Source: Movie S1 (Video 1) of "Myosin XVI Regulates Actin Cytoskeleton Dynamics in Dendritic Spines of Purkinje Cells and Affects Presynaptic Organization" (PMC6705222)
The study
Myosin XVI is an unconventional myosin made by neurons that binds a regulator of actin polymerization. The authors use mouse Purkinje cells in culture, knockout mice and brain tissue to ask whether it plays a role in actin regulation in dendritic spines (small protrusions on dendrites that carry excitatory synapses) and in synapses.

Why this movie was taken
It is part of the basic description of where the protein is in the cell. It shows a dendrite branch of a live mouse Purkinje cell after 14 days in a mixed cerebellar culture, with no drug treatment. Purkinje-specific plasmids express the myosin XVI heavy chain tagged with GFP (mGFP-MYO16, green) and FusionRed, which fills the cell (volume marker, magenta). Single spinning disk confocal plane, one frame every 2 s, about 5 min; clock in min:sec. Frames were denoised, bleach-corrected and averaged over three frames. Scale bar 2 µm.

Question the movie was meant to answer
How is tagged myosin XVI distributed in the dendrite and its spines, and does its distribution change over time?

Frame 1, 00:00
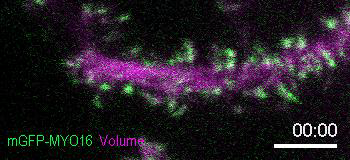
This dendritic branch belongs to a living Purkinje cell, whose spines each normally house the postsynaptic side of an excitatory synapse, mostly from granule cell parallel fibres. From other work, spine actin is a dense, branched network that keeps its shape while its filaments assemble and disassemble within tens of seconds to minutes. Myosin XVI is known to bind the WAVE1 complex, which activates Arp2/3 to nucleate branched actin, so it could place actin assembly in spines; it also binds actin in an ATP-dependent way in brain extract, but its motor activity has not been characterised [PMC7464383].

At the start, tagged myosin XVI is already concentrated in the spines. FusionRed, free to diffuse, reports cytoplasmic volume and is strongest in the thick shaft, whereas mGFP-MYO16 is weak there and strong in small protrusions along both sides. Relative to FusionRed, the brightest spine pools show nearly four times the shaft's mGFP-MYO16. The myosin is therefore enriched rather than merely filling space, probably held by actin or other spine proteins. Some protrusions carry a compact spot, others an elongated streak, and signal over the shaft toward the thinner-looking part probably comes from spines facing the objective or crossing this single plane.

One frame cannot tell stable anchoring from constant exchange. The movie will show whether the spine pools persist, shift within spines or move between spine and shaft; overexpression could exaggerate the enrichment.

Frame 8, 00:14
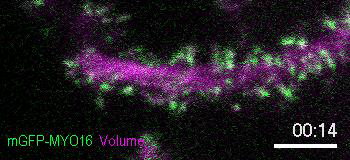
Myosin XVI stays in nearly the same set of spines over these 14 s, but its distribution inside individual spines is already changing. The clearest case is the long streak on the lower side of the branch, near the thinner-looking part. It keeps its length for about 4 to 6 s, then its outer end fades while the part nearer the shaft broadens, leaving a more compact patch. The spine's total myosin signal hardly changes, so this is a rearrangement rather than a loss. Below the middle of the branch, a diffuse, hooked signal likewise resolves into a tighter spot.

Such steady reshaping over several seconds fits spine actin turnover: a protrusion retracts as its filaments are disassembled or pulled back, and the myosin follows its binding sites. Myosin could also shift within an unchanged spine; FusionRed is present in this spine but too weak, and too mixed with the bright mGFP signal in this file, to decide. The shaft shows no matching rise in mGFP-MYO16, so nothing suggests bulk release from spines, although exchange of single molecules would be invisible.

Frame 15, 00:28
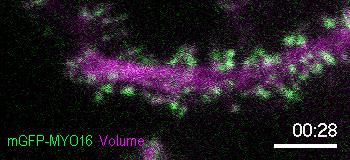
The spines keep remodelling their myosin XVI while almost every spine pool stays in place. The spine on the lower side whose streak had condensed now does the reverse: its compact patch spreads sideways from about 00:20 and is broader and more diffuse at 00:28. Its close neighbour changes much less. Over the thinner part of the shaft, an elongated pool with two bright ends draws into one shorter patch during the last few seconds. Near the thick end, a faint outer spot brightens and moves slightly toward the shaft.

Opposite changes in spines a micrometre or so apart argue against whole-dendrite drift and favour local control, probably each spine's own actin network growing and shrinking with myosin XVI bound to it. Small tilts through the focal plane could still contribute. The spreading also weakens a simple retraction reading of the earlier streak; reversible reshaping fits better. The shaft remains poor in mGFP-MYO16, with no visible traffic between spines.

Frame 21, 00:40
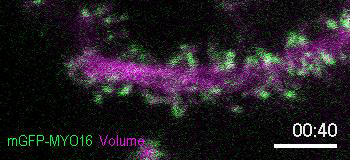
Myosin XVI keeps being rearranged within spines that persist, and one spine now changes in amount as well as in shape. The lower-side spine near the thinner-looking part, whose pool had spread by 00:28, narrows through a short streak around 00:34 and is a compact spot again by 00:40. Its total myosin signal drops by about a third between 00:24 and 00:36, and its FusionRed falls with it, while the neighbouring spine stays equally bright. Part of the spine has probably shrunk or tilted out of this single plane, so this compaction is not pure gathering of the myosin, unlike the first one.

On the opposite side of the shaft, two separate myosin pools stay distinct until about 00:34, then their gap fills, leaving one broad patch. They could be two lobes of one spine or neighbouring heads leaning together; true fusion cannot be inferred. The spots over the nearby shaft first form a loose chain, then blur and dim, possibly as those spines leave the plane.

Below mid-branch, a two-part pool also becomes one compact spot. The FusionRed-filled shaft still gains no visible myosin, so nothing suggests bulk release into it.

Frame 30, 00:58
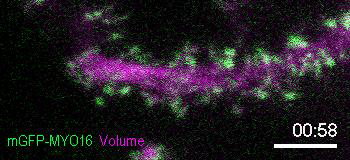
Individual spines keep reorganising their myosin XVI out of step with one another, and reversal now appears in a second spine. Below mid-branch, the spot that was compact at 00:40 loosens from about 00:46 and by 00:58 is a dimmer, spread pool reaching back toward the shaft. Meanwhile the broad patch opposite the lower-side pair, near the thinner part, draws together by about 00:48 and stays bright. Further along that upper side, a continuous crescent of myosin holds until about 00:52, then thins in the middle, leaving two spots by 00:58.

A crescent that resolves into two spots could be one spine head whose actin rearranges into two domains, or two adjacent heads separating; FusionRed is too weak there to tell. Gradual changes in opposite directions still suggest local actin turnover moving the myosin's binding sites, although dimming spots may partly be leaving the focal plane. Most pools persist, and the FusionRed-filled shaft remains poor in myosin.

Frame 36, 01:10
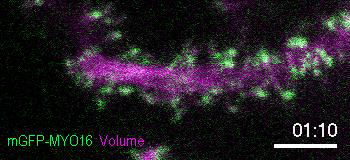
The spines keep redistributing myosin XVI internally, and the two-spot pool on the upper side now changes again. Its spots are bridged by about 01:02 to 01:04, then a side lobe brightens toward the thick end, so by 01:10 the myosin occupies three joined domains. This rapid return of the bridge favours lobes of one irregular spine head, or heads in close contact, over a lasting separation. The lobe could be newly branched actin recruiting myosin, or part of the head tilting into focus.

The lower-side spine near the thinner part draws in its outer tail and becomes rounder and brighter by 01:06, its third compaction. A faint link toward the shaft from about 01:04 is probably its neck. Below mid-branch, one weak pool gathers into a clear spot while its neighbour thins, so the changes remain local. No pool is seen travelling along the FusionRed-filled shaft; spine enrichment persists while its internal pattern fluctuates.

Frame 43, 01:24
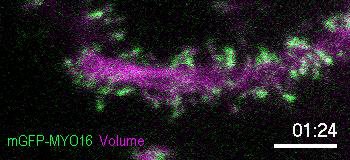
Myosin XVI keeps being reshaped inside persisting spines, and three neighbouring spines now do different things. On the upper side, the three-domain pool consolidates: its two main spots join by about 01:14, and by 01:24 they form one solid bar standing away from the shaft while the side lobe fades. That favours transient domains within one irregular head, though closely touching heads remain possible. Next to it, a compact spot broadens from about 01:20 and meets the weaker pool beside it, probably as actin carrying myosin spreads or the heads lean together.

Opposite, the lower-side spine loses its round shape within 2 to 4 s and becomes a slanted streak, while its close neighbour keeps its core. Below mid-branch, the spot that had gathered by 01:10 fades, through dispersal or loss of focus. No pool visibly enters the FusionRed-filled shaft, so local actin remodelling still fits better than transport between spines.

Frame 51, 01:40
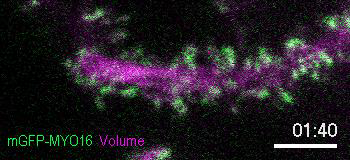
Myosin XVI is now arranged around weaker centres in some spine heads while the spines themselves persist. Below mid-branch, the spine next to the spot that had faded, whose own pool had thinned around 01:10, refills from about 01:26 and becomes a broad, bright patch by 01:32. From about 01:34 its outer half surrounds a small dim gap, and by 01:40 it resembles a small, uneven ring. The faded neighbour stays weak throughout, so the two spines continue to behave differently; the refilling could be actin regrowth carrying myosin or a head moving back into focus. On the upper side, the solid bar holds until about 01:34, then opens within a few seconds into a broad, curved pool with a weaker interior.

A rim of myosin would fit binding to actin near the head membrane, perhaps around a core occupied by endoplasmic reticulum, which Purkinje spines are known to contain. A slight focus change through a head, or noise, could also hollow the pattern.

Near the thinner part, the lower-side streak lengthens after 01:34 while its neighbour keeps its core. The FusionRed-filled shaft shows no travelling pool.

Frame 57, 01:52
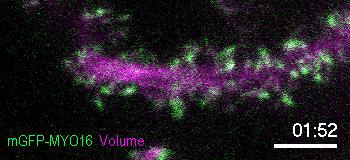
Myosin XVI leaves the rim-like patterns within seconds, so these were passing arrangements rather than a fixed layout of the spine head. Below mid-branch, the ring is still visible at 01:42, but its centre fills by about 01:46, and by 01:52 the spine holds a solid, elongated pool. This weakens the idea of a lasting core of endoplasmic reticulum excluding the myosin; a brief gap in the actin network, or a shift of focus through the head, fits better.

On the upper side, the curved pool thins on one flank and forms a crescent by 01:44 to 01:48. Myosin then concentrates at the end nearest the shaft, leaving a bright spot there and a weaker wing outward by 01:52. Its binding sites have probably shifted toward the spine base, though the head could also have tilted.

Near the thick end, a lower-side streak shortens into a compact spot while a fainter pool farther out brightens. The FusionRed-filled shaft gains no clear myosin, even beside the base-heavy spine.

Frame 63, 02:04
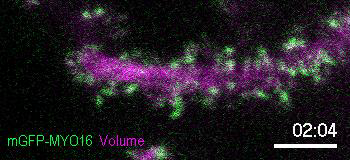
Myosin XVI is redistributed along the length of several spines, and the lower-side spine near the thinner part repeats its extend-and-condense behaviour. Its streak swings by about 10 degrees to point more directly away from the shaft and keeps its reach until about 02:00. The tip then fades within 4 s, and by 02:04 the centre of the pool lies about 0.1 µm nearer the shaft. The swing means the spine itself probably moves as well as reorganising its actin, though a tip tilting out of focus would look similar.

On the upper side, the outer wing of the base-heavy pool condenses into a distinct spot by about 01:56 to 02:00 while the basal spot dims, so the earlier bias toward the base weakens. Below mid-branch, the broad pool narrows into a hooked streak by 02:04, as if the spine head thinned or turned.

Separate spots over the thinner shaft become a connected chain from about 01:58, probably through spreading or overlap of neighbouring spines. That chain does not advance along the shaft, so it gives no evidence for transport.

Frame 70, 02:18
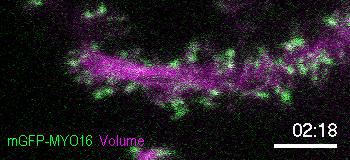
Myosin XVI keeps switching between spread and gathered arrangements within persisting spines, and several patterns from 02:04 now reverse. The lower-side spine near the thinner part again gathers its pool, which is rounder and brighter by 02:14. A weaker link toward the shaft ends in a small separate spot by 02:18, probably myosin in the neck or spine base. Its close neighbour stays a short streak.

Near the thick end, an outer and an inner pool join by about 02:14 into one bar lying along the shaft. They could be lobes of one head bridged by new actin, or two heads leaning together. Below mid-branch, the hooked streak instead loosens from about 02:12 into a dimmer, irregular patch, through actin rearrangement or tilt out of focus.

The chain over the thinner shaft separates into spots by about 02:08 to 02:12 without advancing, which supports temporary overlap or spreading of neighbouring spine pools rather than transport.

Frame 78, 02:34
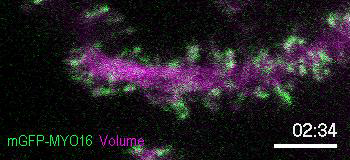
Spines keep rearranging their myosin XVI, and the lower-side spine near the thinner part also regains signal. The small spot between its rounded pool and the shaft links to that pool by about 02:22, and by 02:32 to 02:34 the myosin forms one slanted streak. This supports the earlier reading of the spot as myosin in the neck or base of the same spine. Its total signal rises by roughly a third between 02:12 and 02:34, to the level of the first seconds, and its FusionRed rises too. The spine is therefore probably larger or better placed in the plane, and fresh recruitment of myosin cannot be separated from that. The neighbouring streak instead shortens into a compact patch by about 02:26 without brightening, which argues against a general focus shift.

On the upper side over the thinner part, the bar-shaped pool opposite this pair bends into an arch by 02:32. Below mid-branch, the irregular patch takes on a rounded outline with a weaker centre at about 02:24 to 02:28, then becomes a slanted pool. Such short-lived shapes fit actin repeatedly rebuilt within each head; small tilts could contribute. The FusionRed-filled shaft shows no travelling pool.

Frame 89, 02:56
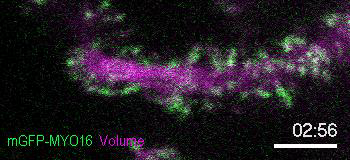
Myosin XVI shifts toward the shaft in the spine below mid-branch, while other spines rearrange independently. That spine's slanted pool is strongest toward its outer end until about 02:48. The pool then broadens and loosens by 02:52, and by 02:56 it is brightest nearer the shaft with only a weaker tip. Actin may be disassembling at the tip while myosin-binding filaments persist or form closer to the base, though a tilt of the head remains possible.

Across the shaft, a rounded spine pool narrows from about 02:48 into a slanted streak. Toward the thick end, a short lower-side pool gradually lengthens along the shaft. In contrast, the lower-side streak near the thinner part keeps its slant, so a spine's myosin can also hold one arrangement for over 20 s. Spots over the thinner shaft blur together by 02:56, perhaps partly through defocus. The FusionRed-filled shaft shows no travelling pool.

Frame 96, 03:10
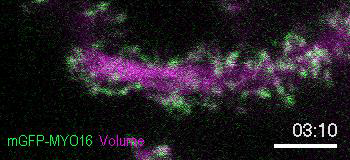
Myosin XVI in the lower-side spine near the thinner part divides into two domains after holding one slanted streak for well over 20 s. The streak is continuous until about 03:00. By 03:04 its middle has thinned, and by 03:10 a compact outer spot remains bright while the domain nearer the shaft dims. In earlier cycles the tip faded first, so the actin that holds the myosin can probably be lost from either end of this spine. The inner domain may lie in the spine base or neck, or two touching heads may have come apart. Its close neighbour keeps a compact pool, which argues against a general focus shift.

On the upper side, the arch opposite these spines bows outward into a near-ring with a weaker centre by 03:04 to 03:10; such a rim can evidently last at least several seconds in one head. Across from mid-branch, a slanted pool disperses into a dim patch by about 03:06. Toward the thick end, the pool that had lengthened along the shaft thins by 03:04, then breaks into spots.

No pool visibly enters the FusionRed-filled shaft, although mGFP-MYO16 over its thick part has crept up by more than a tenth since the start while FusionRed stayed level. Slow release, spines drifting into the plane, or bleach correction could cause this.

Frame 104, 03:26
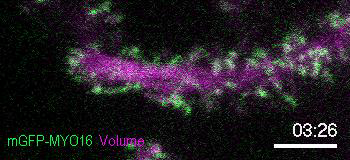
Myosin XVI re-forms a streak in the lower-side spine near the thinner part, so the split into two domains was temporary. The outer spot stays compact and separate until about 03:18. It then stretches back toward the inner domain from 03:20, and by 03:26 it is a thin, slanted streak holding only about half the signal of 03:00, so part of the spine has probably thinned or left the plane. Return of the same slant along the same line favours one spine over two heads that had come apart, although the inner domain is weak by then. The neighbour keeps its compact core.

Toward the thick end, the row of myosin spots beside the shaft joins by about 03:20 into a continuous line that persists to 03:26. They may be lobes bridged by new actin, or adjacent heads touching. Below mid-branch, the broad pool brightens by about a fifth near the shaft by 03:22 and at the same time sends out a tail ending in a small, weaker spot by 03:26. It therefore extends outward while keeping its shaftward bias, as if actin were added at the tip of a filled base; a tilt could contribute. The upper-side near-ring over the thinner part keeps its weaker centre throughout. The FusionRed-filled shaft still shows no travelling pool.

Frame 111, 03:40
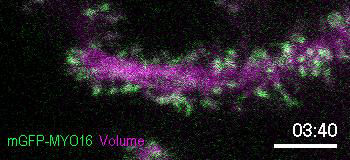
Myosin XVI breaks up again in the row beside the thick part of the shaft, repeating at the same site the change seen around 03:10. The line stays continuous until about 03:32. The domain toward mid-branch then thickens as the links thin, and by 03:38 to 03:40 three spots stand apart. Myosin may be gathering onto a few actin-rich sites as filaments between them disassemble, or touching heads may be separating; recurrence of nearly the same spots suggests preferred sites or distinct heads rather than a moving stream.

On the opposite side, a bright spine pool loses about a third of its signal from 03:34 to 03:40, leaving small weak spots, through dispersal or tilt out of focus. Over the thinner part, the upper-side near-ring resolves by 03:36 to 03:40 into a bright spot nearer the shaft and a weaker outer one, and the blurred pools over the shaft sharpen into separate spots. The rim had lasted about half a minute, longer than those seen around 01:40. The lower-side streak there holds its slant and extends back toward the shaft by 03:36, supporting one spine with a tip-to-base axis. The FusionRed-filled shaft shows no travelling pool.

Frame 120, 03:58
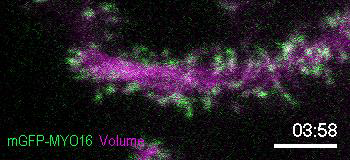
Neighbouring spines beside the thick part of the shaft now move their myosin XVI independently, which helps interpret the row that had joined and split there. From about 03:46 the end spot shifts away from the shaft, while the middle spot moves toward it and grows larger and brighter by 03:52 to 03:58. The third, elongated pool draws into a shorter patch. Such diverging movements favour separate spine heads that sometimes touch over one pool breaking into domains, with each head probably moved by its own actin.

Directly across the shaft, a small pool at the shaft edge dims while a faint one farther out brightens from 03:44. By 03:52 to 03:58 this has spread into a broad, uneven, arch-like patch, through actin growth carrying myosin or a head tilting into focus. Below mid-branch, the hooked streak keeps its bright outer end, and the adjacent loose patch reorients to point away from the shaft. The FusionRed-filled shaft shows no travelling pool.

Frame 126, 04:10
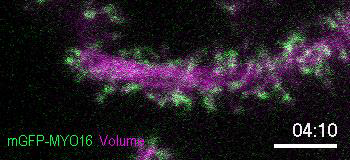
Myosin XVI is pulled back toward the shaft in the spine below mid-branch, undoing its outward extension within a few seconds. Its hooked tail is still bright at 04:00, thins at 04:02 and is almost gone by 04:06, while the pool nearer the shaft brightens by about a fifth and stays broad to 04:10. Gain near the base as the tip empties suggests that tip actin disassembled or retracted, with part of the myosin kept on the remaining filaments, although the tip may have tilted out of focus. The adjacent patch keeps pointing away from the shaft, so the dendrite as a whole did not shift.

The lower-side streak near the thinner part does the opposite: from about 04:06 its myosin concentrates in a compact outer spot, leaving only a weak link toward the shaft. Across from it, the inner and outer domains left when the near-ring broke up stay joined at their outer side and by 04:10 are closing into one bar. Nearer mid-branch on that side, two upright lobes become bridged at their outer ends by about 04:04, then blur. The FusionRed-filled shaft gains no visible pool, so nothing suggests bulk release of the tip myosin into it.

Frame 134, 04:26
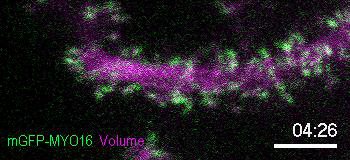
Myosin XVI returns to earlier arrangements in several spines at once, which fits repeated local rebuilding of actin. The lower-side spine near the thinner part keeps its compact outer spot until about 04:12 to 04:14. Its myosin then stretches back toward the shaft, and by 04:24 to 04:26 it forms a thin streak along the familiar slant. Return of the weak link strengthens the reading of one spine with a tip-to-base axis.

On the upper side opposite it, the pool that had closed into a bar holds until about 04:18. Its outer half then opens within a few seconds into an arch with a weaker centre and dims, leaving the inner end brightest. The same head had carried a near-ring from about 03:04 to 03:32, so the hollow shape recurs there. Actin may be thinning in that part of the head, or the head may be tilting.

Below mid-branch, a fine outward tail reappears by 04:24, so the withdrawal around 04:04 was reversible. The FusionRed-filled shaft shows no travelling pool.

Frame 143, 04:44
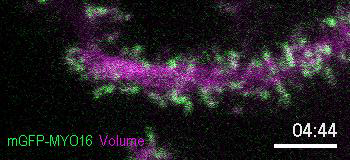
Myosin XVI extends toward the shaft in one upper-side pool over the thinner part, while the pool beside it stays separate. The bright spot left at the inner end of the arch is still compact at 04:28 to 04:32, begins to lengthen inward by 04:34, and by 04:38 is an upright streak reaching the shaft edge. That shape persists to 04:44. The former outer part of the arch remains as its own weaker spot, so the arch has come apart into two pools, either two domains of one head or two heads that had been touching. The actin probably reorganised between head and base, carrying the myosin's binding sites along, although the spine could also have swung in the plane.

The lower-side streak fills in between its spots by about 04:32, then becomes a broader, two-part patch by 04:44, again without losing its pool. Further along that side, a faint process pointing away from the shaft, already visible around 03:58 to 04:02 and dimmer since, regains myosin from about 04:30. It is therefore an existing protrusion refilling, extending or tilting back into focus, not a new spine. The FusionRed-filled shaft still shows no travelling pool.

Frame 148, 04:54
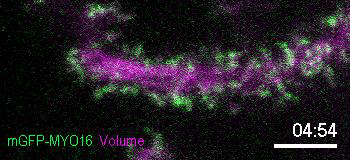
Myosin XVI withdraws again from the outward tail of the spine below mid-branch, resembling the change around 04:04 but smaller. The tail is present until about 04:46 and shortens by 04:48. By 04:50 the pool is bright nearer the shaft, a remnant at the tail's base forms a second spot at 04:52, and by 04:54 the pool is compact. Repeated extension and withdrawal at one site fits reversible actin assembly with myosin retained on the remaining filaments, though tilt remains possible.

Directly across the shaft, a compact spot instead spreads along the shaft edge and dims by 04:52. The lower-side pool near the thinner part loosens by 04:48 and regathers by 04:52 into two linked spots, the outer one spreading sideways, while the upright streak opposite persists as a curved band.

Over nearly five minutes, myosin XVI stays enriched in spines while its pattern within them changes over seconds. mGFP-MYO16 over the thick shaft rose slowly by about a fifth until 03:30 and ends about a tenth above its start, with FusionRed level, so the contrast between spine and shaft weakens somewhat. No pool travels along the shaft, but slow exchange with spines cannot be excluded, and actin itself was not imaged.

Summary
The Purkinje dendrite keeps tagged myosin XVI mainly in its spines. At 00:00 mGFP-MYO16 is strong in small protrusions, whereas FusionRed, which reports cytoplasmic volume, is strongest in the shaft; this reversal persists to 04:54. Other work links myosin XVI to the WAVE1 complex, which promotes branched actin [PMC7464383], so spine actin probably holds the pool while filaments turn over. A companion movie from the same study fits this: myosin and an F-actin probe occupy largely the same structures there and reshape at similar rates.

Within this enrichment, the pools change shape over seconds. One lower-side spine near the thinner part holds a streak at 00:00, a compact spot at 01:10, a two-part pool at 02:18, a slanted streak at 03:40 and two linked spots at 04:54. Its in-plane signal also varies, falling by about half between 03:00 and 03:26. A spine nearer mid-branch opens from a bar into a curved rim around 01:40; a different one, over the thinner part, forms a rim from about 03:04 to 03:32 and again near 04:22. Below mid-branch, a spine's outward tail withdraws around 04:04, returns by 04:24 and partly withdraws again by 04:54. Neighbours change out of step and the dendrite barely drifts, which favours local control. No pool visibly travels along the shaft.

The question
The movie answers the first part clearly for this branch: tagged myosin XVI is enriched in spines, with about three to four times the shaft's displayed mGFP signal relative to FusionRed. It answers the second part partly. Enrichment persists, but the pattern within spines changes continually, seen best in the lower-side spine. The contrast with the shaft also weakens: mGFP over the thick shaft rises by about a fifth up to 03:30 while FusionRed stays level, then partly falls. Slow redistribution, spines entering the plane or bleach correction could explain that rise.

The movie cannot separate protein moving within a spine from the spine itself moving, changing size or tilting through the single plane. In the lower-side spine, FusionRed mostly rises and falls with the myosin, but it is weak and mixed with the mGFP signal in this file. Frames were averaged over three, so steps within about 4 s are blurred. Exchange of molecules is invisible, and overexpression in one branch limits generality.

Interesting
First, myosin XVI repeatedly extends and condenses in the lower-side spine (00:00 to 00:14, 02:00 to 02:04, 03:10 to 03:26). From about 02:30 to 04:26 it keeps nearly the same axis; earlier the streak also swings. Actin may be rebuilt along a tip-to-base path in a spine that itself moves. I am moderately sure of the recurrence, less of the cause. Fast three-dimensional imaging with actin and membrane markers, with and without latrunculin or jasplakinolide, would test it.

Second, some heads show a myosin rim with a weaker centre, for seconds around 01:40 and for about half a minute from 03:04. Myosin could bind actin near the membrane, or surround a transient gap. Confidence is low for the brief cases, since focus or noise could mimic them, and moderate for the longer one. Super-resolution imaging with actin and endoplasmic reticulum markers would help.

Third, pools beside the thick part join and part (03:20 to 03:58), and by 04:54 they lie in a broken line again. Neighbouring heads may touch intermittently; I am fairly confident of the joining, unsure about contact. A bright membrane label, followed by electron microscopy of the same branch, could identify separate spines.

